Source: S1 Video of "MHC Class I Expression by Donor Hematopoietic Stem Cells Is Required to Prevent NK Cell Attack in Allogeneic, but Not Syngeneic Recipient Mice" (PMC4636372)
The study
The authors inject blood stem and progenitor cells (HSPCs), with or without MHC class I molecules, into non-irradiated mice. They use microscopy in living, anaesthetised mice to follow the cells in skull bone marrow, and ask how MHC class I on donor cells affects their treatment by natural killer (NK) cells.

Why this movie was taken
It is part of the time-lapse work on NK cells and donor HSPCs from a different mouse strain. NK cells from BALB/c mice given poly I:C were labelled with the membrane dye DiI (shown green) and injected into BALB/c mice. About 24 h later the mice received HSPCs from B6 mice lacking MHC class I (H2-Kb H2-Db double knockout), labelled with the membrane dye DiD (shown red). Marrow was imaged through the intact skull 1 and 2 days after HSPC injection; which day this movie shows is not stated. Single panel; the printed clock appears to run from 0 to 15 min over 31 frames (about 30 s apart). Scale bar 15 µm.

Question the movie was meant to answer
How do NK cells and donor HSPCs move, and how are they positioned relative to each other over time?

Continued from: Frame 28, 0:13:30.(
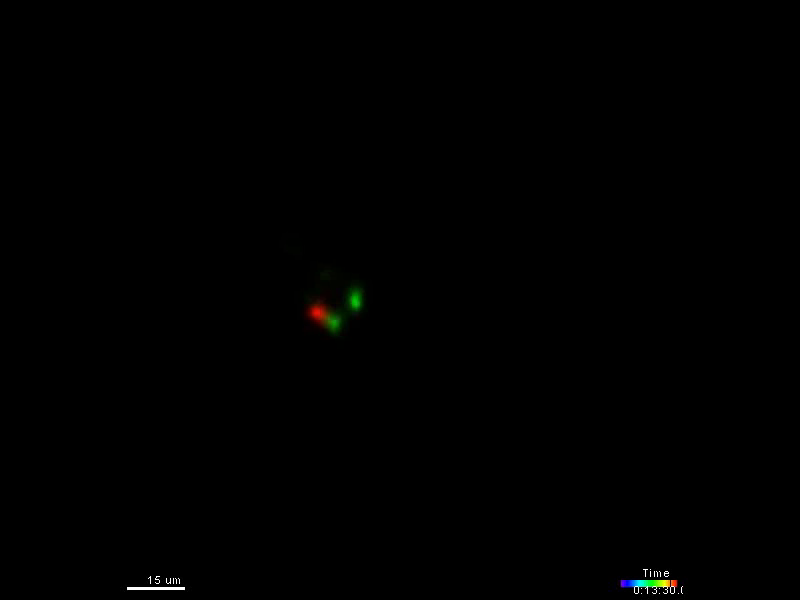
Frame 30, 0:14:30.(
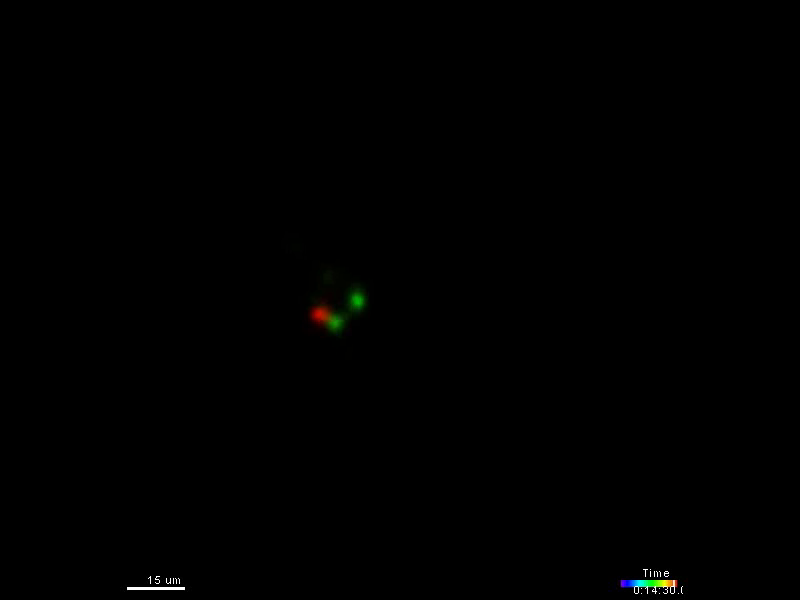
The donor HSPC and its adjoining NK cell remain paired and draw marginally closer. The NK cell's centre shifts about 0.5 µm, mostly toward the nearly still HSPC by fourteen minutes, taking the spacing from about 4.5 to 4 µm. It stays near that value while all three bodies shift the same way in the next 30 seconds, the second one least. The spacing has been this short before, so a changing part of the NK cell in focus explains it as well as a tightening adhesive contact.

The HSPC rounds slightly at fourteen minutes, then lengthens again toward the NK cell, so its outline has not settled. The DiD taper and border overlap persist without growing into the NK cell's body, which gives no new support for membrane transfer. The HSPC's DiD signal continues its slow decline without blebs or fragments. The second DiI body rounds and dims, remaining about 10 µm from the HSPC. A faint trace still reaches toward the adjoining NK cell, so one elongated NK cell remains possible. The pair has lasted fourteen and a half minutes without visible killing.

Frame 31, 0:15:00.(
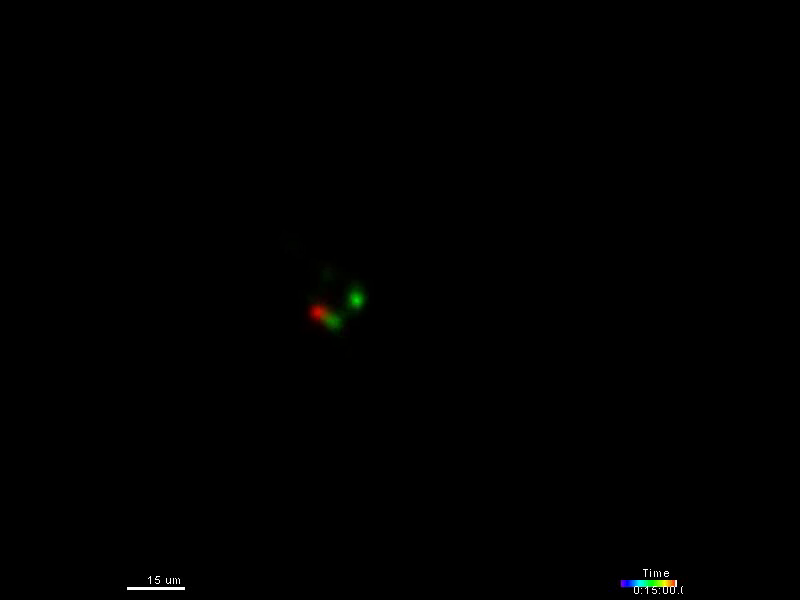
The donor HSPC and its adjoining NK cell end the movie still paired, so this NK cell has stayed beside one donor cell for the full fifteen minutes. In the last 30 seconds its DiI body dims and lengthens toward the HSPC, and its near end overlaps the DiD edge more broadly. An NK cell spreading along an adhesive contact could do this, but its outline has swung this much before, and the second DiI body brightens at the same time, so a depth change is as likely.

The HSPC remains rounded, without fragments, but its DiD signal is now only about half what it was at the start, after a gradual decline. DiI signal overall has not fallen, and the NK cell beside it has gained no DiD. Bleaching of the donor's dye is therefore more likely than damage or membrane uptake, although the movie cannot prove it.

All three bodies shift the same way by under 1 µm, the second about half as far as the HSPC, keeping spacings of 4 to 5 µm and about 10 µm. Nearly all the motion here is drift or slight deformation of the tissue, with no clear crawling by any cell. Lasting proximity therefore fits adhesion to a class I-deficient donor cell or a shared pocket; one pair, without a class I-positive comparison, shows neither missing-self recognition nor killing.

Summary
NK cells balance activating signals against inhibitory receptors that read MHC class I. A donor HSPC without H2-Kb and H2-Db offers little inhibition, so a primed recipient NK cell might be expected to engage it. Here, one DiD-labelled HSPC sat beside a DiI-labelled NK cell from 0:00 to 15:00, about 3.7 to 4.7 µm apart centre to centre. A second DiI body stayed about 10 µm from the HSPC and never joined the pair. The HSPC wandered by 1 to 2 µm but ended almost where it began. The three bodies moved to and fro mostly in step, although after about five minutes the second body moved only about half as far as the HSPC, so passive, slightly uneven tissue movement explains most displacement.

The adjoining NK cell repeatedly broadened, rounded and seemed to reach toward the second body (building from 5:00 to 6:00, and again near 11:00), but each change reversed. At 13:00 the HSPC lost its round outline, then regained it by 13:30 without a change in total signal, as movement during the scan would produce. Separately, its DiD signal fell gradually to about half by 15:00 while DiI did not fall, which is probably dye bleaching. The HSPC was still compact at 15:00, without visible fragmentation.

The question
The movie answers this partly. It clearly shows sustained proximity: the HSPC and adjoining NK cell are side by side at 0:00, 3:30, 10:00, 12:00 and 15:00, while the second DiI body remains apart. No cell visibly crawls away or approaches, although shared drift could hide movements below about 1 µm. In the companion movie of NK cells in mice given class I-deficient HSPCs, a weakly DiI-labelled NK cell crawls about 18 µm in 12 minutes while a strongly labelled one stays put, so crawling can be seen in this kind of marrow recording. In the companion movie with wild-type HSPCs, three NK cells also move only about 3 µm or less in 14 minutes, so stillness alone is not a sign of missing-self recognition.

The movie does not establish membrane contact, because signals blur together and depth is not shown. Nor does it show that missing MHC class I causes the pairing: there is one pair, no matching class I-positive pair (neither companion movie displays HSPCs) and no reporter of activation or death. Donor stem cells can also stop by themselves: in another transplant study, cells lodged in marrow were held partly through VLA-4 and CXCR4 (PMC4649139). How the pairing began and ended lies outside these fifteen minutes.

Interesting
1. The adjoining NK cell's main signal lies about 20° further around the HSPC's border at 3:30 than at 0:00, and stays near there later, while the direction to the second body turns only about 3°. It may have slid along the donor surface while attached; a changing optical section could look the same. Confidence is low. Faster z-stacks with labelled vessels or matrix would separate sliding from drift.

2. The pair's spacing of about 4 µm is short for two whole cells, typically 6 to 8 µm or more across. However, isolated NK cells in both companion movies also show bright cores only about 2 to 4 µm wide, so small size here need not mean stacking or partial sectioning. The display may trim dim edges, or the printed scale may understate size, in which case all distances here would be too short. The two DiI bodies, joined at times by a faint trace, may still be one NK cell. I am confident in the spacing relative to the printed bar, but not its cause. A calibration slide and three-dimensional imaging with cytoplasmic and nuclear labels would resolve this.

3. The faint neighbour and the second DiI body both start with signal in the DiD channel. The second body loses about 80% of it by 5:00 and the neighbour about two thirds, while their DiI holds or rises. The HSPC's edge, about equally bright in DiD at the start, loses only about a quarter by then. Their signal therefore probably was not donor DiD taken up by trogocytosis, nor DiI leaking into that channel, and a quickly bleaching autofluorescence is my guess. Confidence is moderate for the different fading rates and low for the cause. Unlabelled and single-dye controls with spectral imaging would test it.

